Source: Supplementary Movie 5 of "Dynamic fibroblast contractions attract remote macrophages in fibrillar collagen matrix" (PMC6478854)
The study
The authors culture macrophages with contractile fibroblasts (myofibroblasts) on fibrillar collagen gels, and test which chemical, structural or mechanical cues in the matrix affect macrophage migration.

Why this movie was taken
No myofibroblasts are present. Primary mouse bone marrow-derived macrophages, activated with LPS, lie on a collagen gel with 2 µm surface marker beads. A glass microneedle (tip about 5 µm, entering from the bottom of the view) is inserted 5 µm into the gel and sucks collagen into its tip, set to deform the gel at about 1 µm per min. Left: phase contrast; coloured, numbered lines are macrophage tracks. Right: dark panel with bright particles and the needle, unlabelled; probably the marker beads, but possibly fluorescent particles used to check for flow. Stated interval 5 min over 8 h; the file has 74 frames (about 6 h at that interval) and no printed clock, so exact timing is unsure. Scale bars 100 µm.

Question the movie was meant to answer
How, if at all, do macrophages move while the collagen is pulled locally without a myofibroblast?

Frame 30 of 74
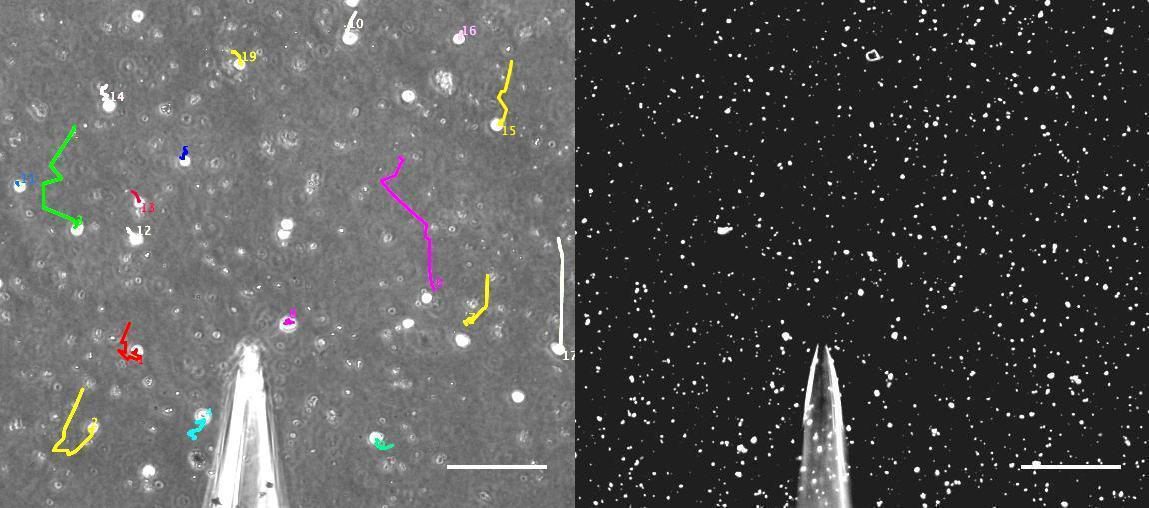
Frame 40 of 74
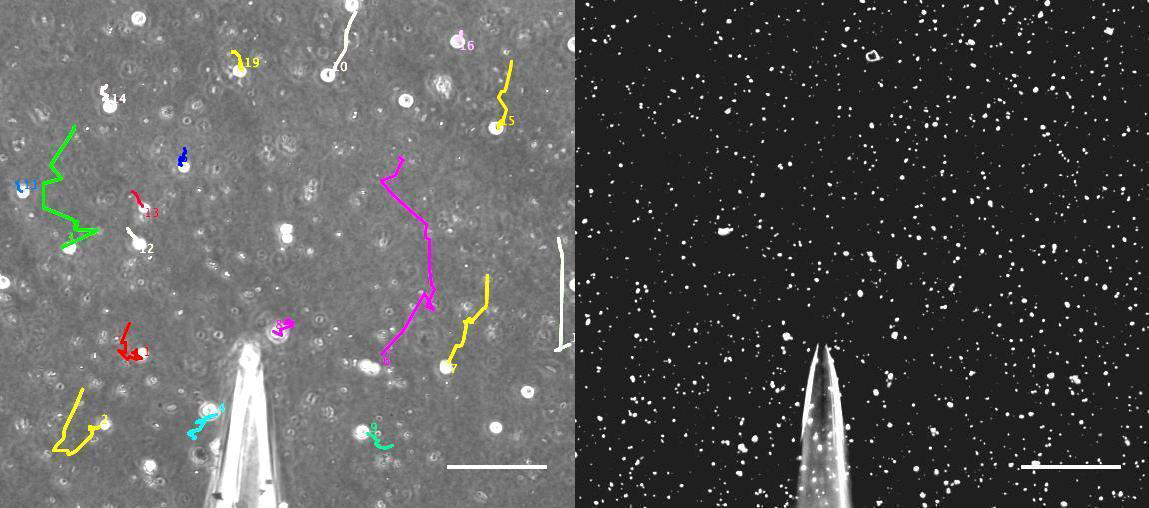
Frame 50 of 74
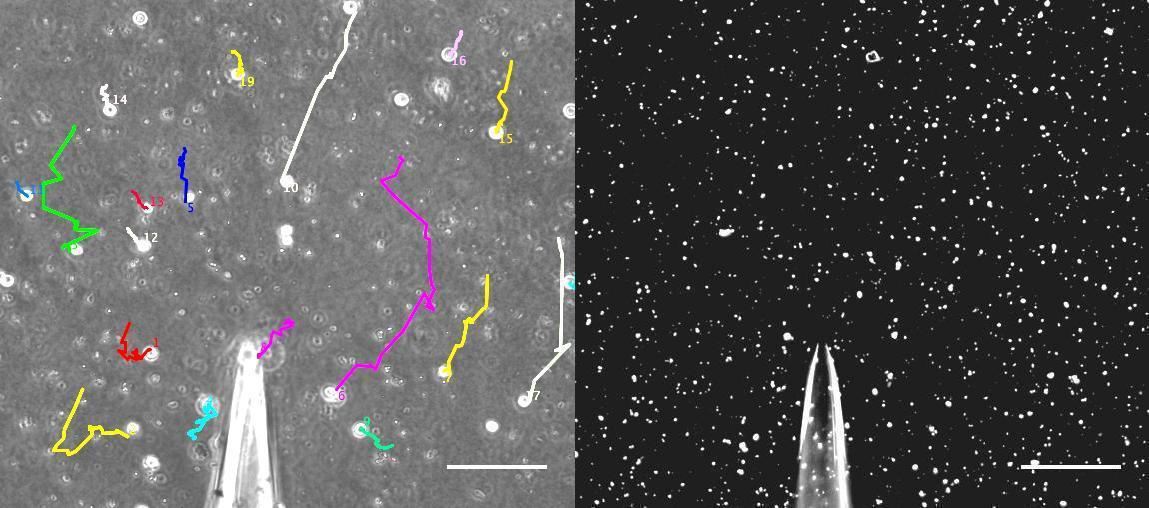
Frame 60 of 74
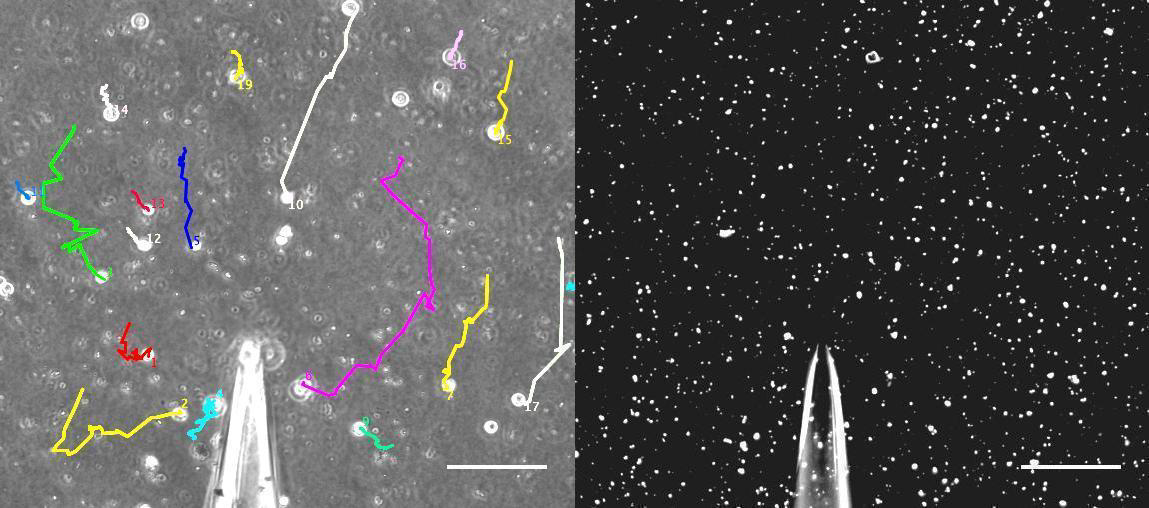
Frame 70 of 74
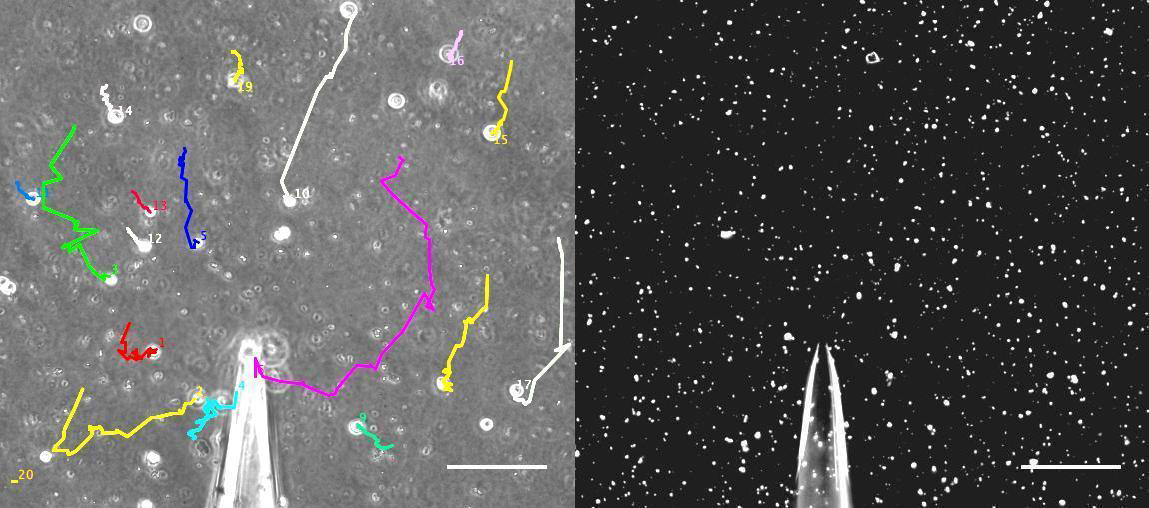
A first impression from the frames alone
The longest inward runs continue or start while the gel has almost stopped sliding. Seen: specks and slow cells slide inward mainly in frames 11-20 and 30-40, then advance only about 1-4 µm in frames 40-50 and about 1 µm or less in frames 50-60. In those same quiet intervals cell 10 runs about 120 µm and cells 2, 3 and 5 gain about 35-50 µm. Inference: if cells read fibril movement as it happens, runs should coincide with slides. The mismatch suggests that cells respond with a lag of tens of minutes (if frames are 5 min apart), read stored strain or alignment instead of velocity, or are moved by something unrelated to the gel. The alternation is loose, because cell 6 also ran during frames 11-20.

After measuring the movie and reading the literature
Macrophage runs show no timing by gel slides
In one movie of a needle pulling collagen in small jerks, five of 17 tracked macrophages advanced about 50 to 120 micrometres toward it over a stretch when the gel moved only a few, and their run timing showed no detectable link to the jerks; why they moved is untested.

The tests that would settle cause, a pull-then-hold experiment and tracers filmed with these cells, are not in this movie; what follows concerns timing only.

A needle sucking collagen into its tip mimics a pulling myofibroblast. The paper holds that macrophages respond to how fast their fibrils move, with a trigger near 0.8 µm/min. The first reader saw long runs while the gel was almost still.

The observation holds. Tracked specks show the gel advancing in about 15 short jerks: 4-7 µm inward in frames 11-21, 4-6 in 31-41, 1.5-3.4 in 41-51 and about 1 or less in 51-61. With gel motion subtracted, 5 of 17 tracked objects (cells 2, 3, 5, 6, 10) gain 80, 49, 83, 71 and 121 µm over frames 41-61; the other 12 gain 14 µm or less. In frames 49-57 the gel does not advance, and the five gain 14-50 µm. Single frames confirm real motion.

The pattern is not simply 'quiet means run'. Cells 2 and 3 also gained 37 and 31 µm in the largest-slide window, tumbling pair 6 made its largest gain (60 µm) in another slide period, and in quiet frames 21-31 only pair 6 ran. Cell 10's run is essentially two frames, one of them on a slide, and cells 4 and 10 advance more in slide intervals.

Moment-to-moment following predicts a zero-lag peak. There is none (r = -0.15), and no lag up to 16 frames beats shuffling (p = 0.54 for the maximum), though 30% shared coupling would normally have been detected. So the movie speaks against instantaneous following at speck resolution, but gives no support to the proposed lag. Bunching of the five runners is suggestive (p = 0.07) and counts somewhat against independent internal timing; stored strain cannot be separated from elapsed time. My preferred reading, cell-timed running, is inferred. In Movie 3, 2 of 3 cells ran without a matching local gel step, but that gel moves smoothly, so support is weak.

Passive rolling remains a serious rival: runners are round, one moves about 10 µm/min, and early drift is shared. Still neighbours 12 and 13 and the authors' stated flow control argue against bulk flow only. The dark panel is not synchronous with the cells.

Fig 6a partly contains the point: selected cells beside myofibroblasts stay fast as gel steps shrink. Fig 5, this experiment, is not aligned in time. Directed run-and-tumble of microglia under mechanical stimulus on collagen is published. What is left is a comparison of run times with measured gel jerks, in five cells of one movie.

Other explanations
1. Passive transport or rolling of loosely attached cells (about 27%). For: runners are round and bright; cell 10 covers about 100 µm in two frames (about 10 µm/min at 5 min per frame, against the paper's mean 1.71); pair 6 tumbles; several cells drift down together in frames 1-7. Against: adjacent round cells 12 and 13 gain under 1 µm net in 41-61 while cells 3 and 5 run; Methods report particle and unattached-cell controls. No synchronous tracer is shown, so not excluded.
2. Accumulated strain or alignment (about 11%). For: runners bunch late. Against: cells 9, 11, 12, 13 in the same region do not run, and cells 2, 3, 6 also ran early. Not separable from elapsed time.
3. Common fixed lag (about 5%). For: a weak rise at 8 frames (p = 0.07). Against: not beyond chance over all lags. Cell-specific lags would escape the test.
4. Zero-lag velocity sensing as the paper states (about 2% at speck resolution). For: cells 4 and 10 advance more in slides. Against: zero-lag r = -0.15; no bin mean reaches 4 µm per 5 min, though motion right beside a cell may exceed a bin mean.

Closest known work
PMC10013966 (opened, passages; nearest): BV2 microglia on collagen are attracted by a local mechanical stimulus through run-and-tumble and steer within runs. Same: intermittent directed runs of macrophage-family cells under mechanical stimulus. Left as new: in bone marrow macrophages, runs compared in time with measured stop-start gel slides, without a detectable match (one movie). PMC6478854 (source, opened): same experiment; claims a velocity trigger within 5 min from myofibroblast data; needle timing not analysed in what I read. PMC5647329 and PMC10110959 (abstracts only): intermittent migration of T cells and dendritic cells, no pull.

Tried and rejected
Right-panel beads as the gel clock (rejected: about nine real steps, smaller displacement, not synchronous). Slides as skipped time (rejected for most; a gap at 48>49 remains possible). Quiet frames as duplicates (rejected). One common lag (not beyond chance). Automatic blob linking lost the runners, so overlay endpoints were used, cell 10 was read by hand, and a few overlay glitches in cells 2 and 3 were corrected. The unrestricted correlation gave invalid values where early data were missing and was restricted to frame 11 on. A clock from Fig 5a could only be judged by eye and is not relied on.

